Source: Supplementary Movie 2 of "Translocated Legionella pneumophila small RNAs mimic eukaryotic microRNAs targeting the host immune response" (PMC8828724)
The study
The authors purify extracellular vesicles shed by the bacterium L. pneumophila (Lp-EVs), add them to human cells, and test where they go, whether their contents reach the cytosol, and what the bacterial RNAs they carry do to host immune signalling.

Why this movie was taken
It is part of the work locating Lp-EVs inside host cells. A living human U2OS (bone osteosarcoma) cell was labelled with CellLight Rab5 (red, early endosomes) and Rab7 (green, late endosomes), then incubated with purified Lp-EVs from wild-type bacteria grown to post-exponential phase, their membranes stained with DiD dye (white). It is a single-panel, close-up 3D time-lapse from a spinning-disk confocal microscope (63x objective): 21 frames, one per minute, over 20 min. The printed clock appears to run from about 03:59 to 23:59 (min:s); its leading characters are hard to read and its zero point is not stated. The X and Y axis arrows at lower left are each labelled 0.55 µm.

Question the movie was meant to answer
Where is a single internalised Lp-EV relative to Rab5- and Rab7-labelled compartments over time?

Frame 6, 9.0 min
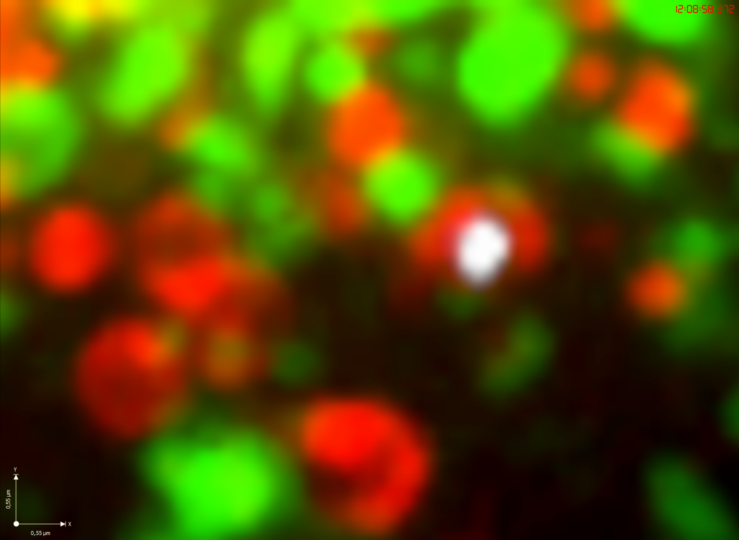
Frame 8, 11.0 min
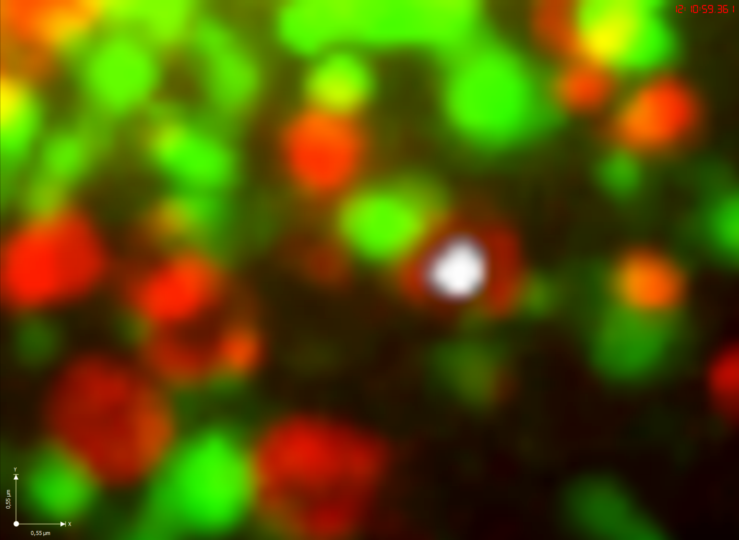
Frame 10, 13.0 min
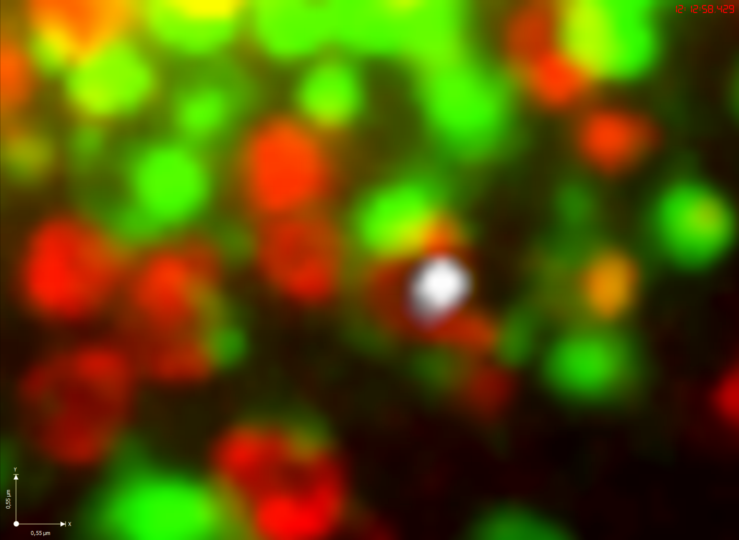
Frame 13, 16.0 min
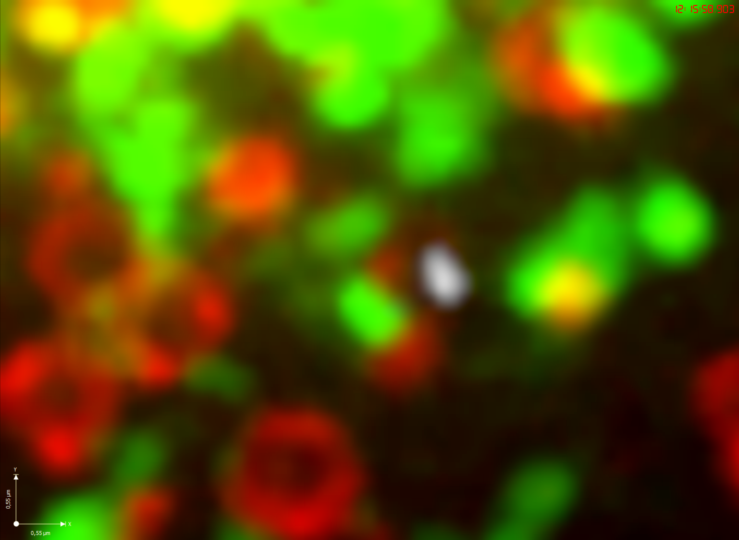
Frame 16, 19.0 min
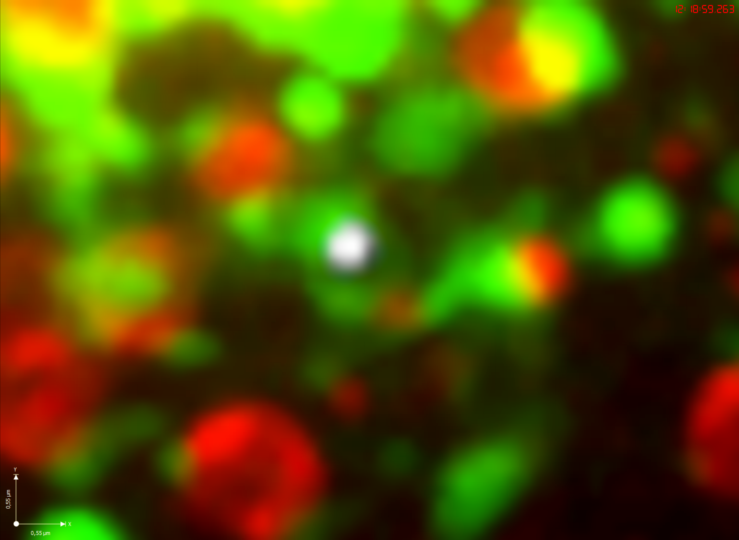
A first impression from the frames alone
A Rab5 body gains Rab7 overlap for several minutes and then returns to Rab5-only: an apparent round trip rather than a conversion. Seen: one small body can be followed nearly continuously. It is Rab5-only early, shifts to mixed Rab5/Rab7 signal at about 9-13 min, is strongly mixed and flanked or wrapped by Rab7 bodies at 14-18 min, shows Rab5 and Rab7 side by side with mixed signal only at their junction at 19 and 21 min, and is a compact, larger Rab5-only body at 22-24 min. Known: endosome maturation is usually described as one-way, Rab5 to Rab7. Inference: this may be a long contact or depth overlap that resolves, an aborted conversion, or a hybrid that sheds its Rab7 domain. The notes do not describe it. It also works as an internal control: several minutes of Rab5/Rab7 overlap in this cell need not end in a switch, so overlap alone is weak evidence for cargo maturation.

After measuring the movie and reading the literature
Late endosomes temporarily overlap one early endosome
In one cell, one small early endosome looks as if it picks up and then loses the late-endosome marker over about 12 minutes, but most of that signal looks like separate neighbouring bodies overlapping it, and without the depth data neither that nor a true round trip is proven.

Said first: the z-stack that would settle this is not available, and two measurements go against my preferred reading. Everything below concerns one endosome in one cell.

The first reader followed a small Rab5 endosome that seems to gain Rab7 and lose it again. That sequence is seen. The red body links through 21 of 21 frames. Green at its core is 15-27 of 255 for five frames, 60-235 for the next thirteen and 23-43 for the last three. It is not bleed-through: red was near its ceiling when green was lowest. Of seven Rab5 tracks of at least six frames, only this one shows the full low-high-low sequence.

Whether its own membrane ever carried Rab7 is untested. Most evidence suggests overlap by separate bodies. Rab7 bodies are visible beside it, first a dim, wide one and then bright ones. In five of thirteen overlapped frames the green peak lies 25-36 px from the red centre, about half a body diameter, and at 19 and 21 min yellow is confined to the facing side. Green drops from 235 to 60 in two minutes, returns to 147 and falls to 23, which suits bodies shifting against each other better than one recruitment cycle. In nine of eleven steps green fails to travel with red (13-61 px apart), while an injected red-shaped control stays within 11 px. At upper right, a red ring and green disc make yellow exactly where their outlines cross. The paper's side views show endosomes stretched in depth.

Against this, seven of thirteen overlapped frames have a local green excess above the 95th percentile of other Rab5 detections. In frames 10-12 the green peak is within 10 px of the red centre, and in the two steps joining them the two move together within 5 px. None of 2,682 shifted paths reproduced the sequence, though that null is crude. A Rab7 body directly above or below, or docked, explains these; a transient hybrid also would. I give overlap or adjacency of separate bodies about 70% and a shed Rab7 domain about 15%.

The late body is larger and dims briefly at 22 min, the weakest link in identity, though no rival is near.

The paper does not mention this body. Rab5-Rab7a contacts and Rab5 domains leaving a maturing endosome are published with better resolution (PMC8106955). What is left is one example, and a caution as inference: here minutes of red/green overlap did not end in a switch, so overlap alone is weak evidence that the EV's compartment matured. It does not show that it did not.

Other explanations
(a) Real docking or kiss-and-run with Rab7 bodies without conversion: a sub-case of the best explanation, about 30% of the total. For: association longer than the chance null; green moves with red in 2 of 11 steps. Against: it does not in the other 9. Untestable without the z-stack. (b) Rab5/Rab7 hybrid that sheds its Rab7 domain (about 15%). For: centred, co-moving green at frames 10-12, lateral boundary at 16-18, then separation. Against: bright Rab7 bodies are mostly visible beforehand as separate objects, and the overlap drops and returns. (c) Aborted conversion, Rab7 recruited and released by one membrane (about 7%). For: the centred green excess. Against: red does not fall as green rises; green is not red-shaped at frames 13-18. Display saturation could hide a modest red change. (d) The late body is a different Rab5 endosome (about 5%; would refute the round trip). For: dimming, irregular shape and growth at frame 19. Against: continuous link, no competing candidate. (e) Red-to-green bleed-through: excluded by frames 3-5. About 3% left for anything else.

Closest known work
Nearest: PMC8106955 (opened). In live MDCK/HeLa cells with Rab5 and Rab7a, maturing endosomes acquire Rab7a partly through vesicular 'kiss-and-run'-like interactions, and Rab5 domains converge and leave as new Rab5 endosomes. Same: Rab5 and Rab7 bodies touch and separate, and a Rab5-only body remains. Different: membrane domains resolved and experiments repeated there. Left as new here: at most one unresolved example in which a whole Rab5 body regains Rab5-only appearance; no new mechanism. PMC8635980 (opened): Rab conversion on enlarged endosomes; Rab5 occasionally peaks more than once, which the authors say may show reversibility, and Rab7 plateaus after the last peak. Here Rab5 persists and green vanishes. PMC9359993 (opened): Rab5 vesicles kiss-and-run on SNX1 sorting endosomes; never seen for Rab7 with SNX1. PMC10397212 (opened): kiss-and-run collisions of APPL1 and EEA1 endosomes, an earlier stage. PMC4065388 (opened): single viruses in Rab5+/Rab7+ intermediate compartments; passages read do not describe a return to Rab5-only. PMC8980073 (search result only, not opened): Rab5-to-Rab7 conversion by fusion of early with late macropinosomes in Dictyostelium.

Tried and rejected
Red-to-green bleed-through: rejected (frames 3-5). Chance crossing: the shifted-path null makes the run unusual (0 of 2,682), which goes against pure coincidence; crowding, dependence and post-hoc choice weaken it. First co-motion test used a larger window dominated by bright neighbours; residual motions of green and red over frames 6-18 correlated weakly and negatively (-0.21 x, -0.34 y). Repeated with a tight window and positive control: 9 of 11 steps disagree, 2 agree. Correction to my first draft: I wrote that a second Rab5 track (frames 6-17) gains green only at its end; it also reaches 108 and 137 earlier.

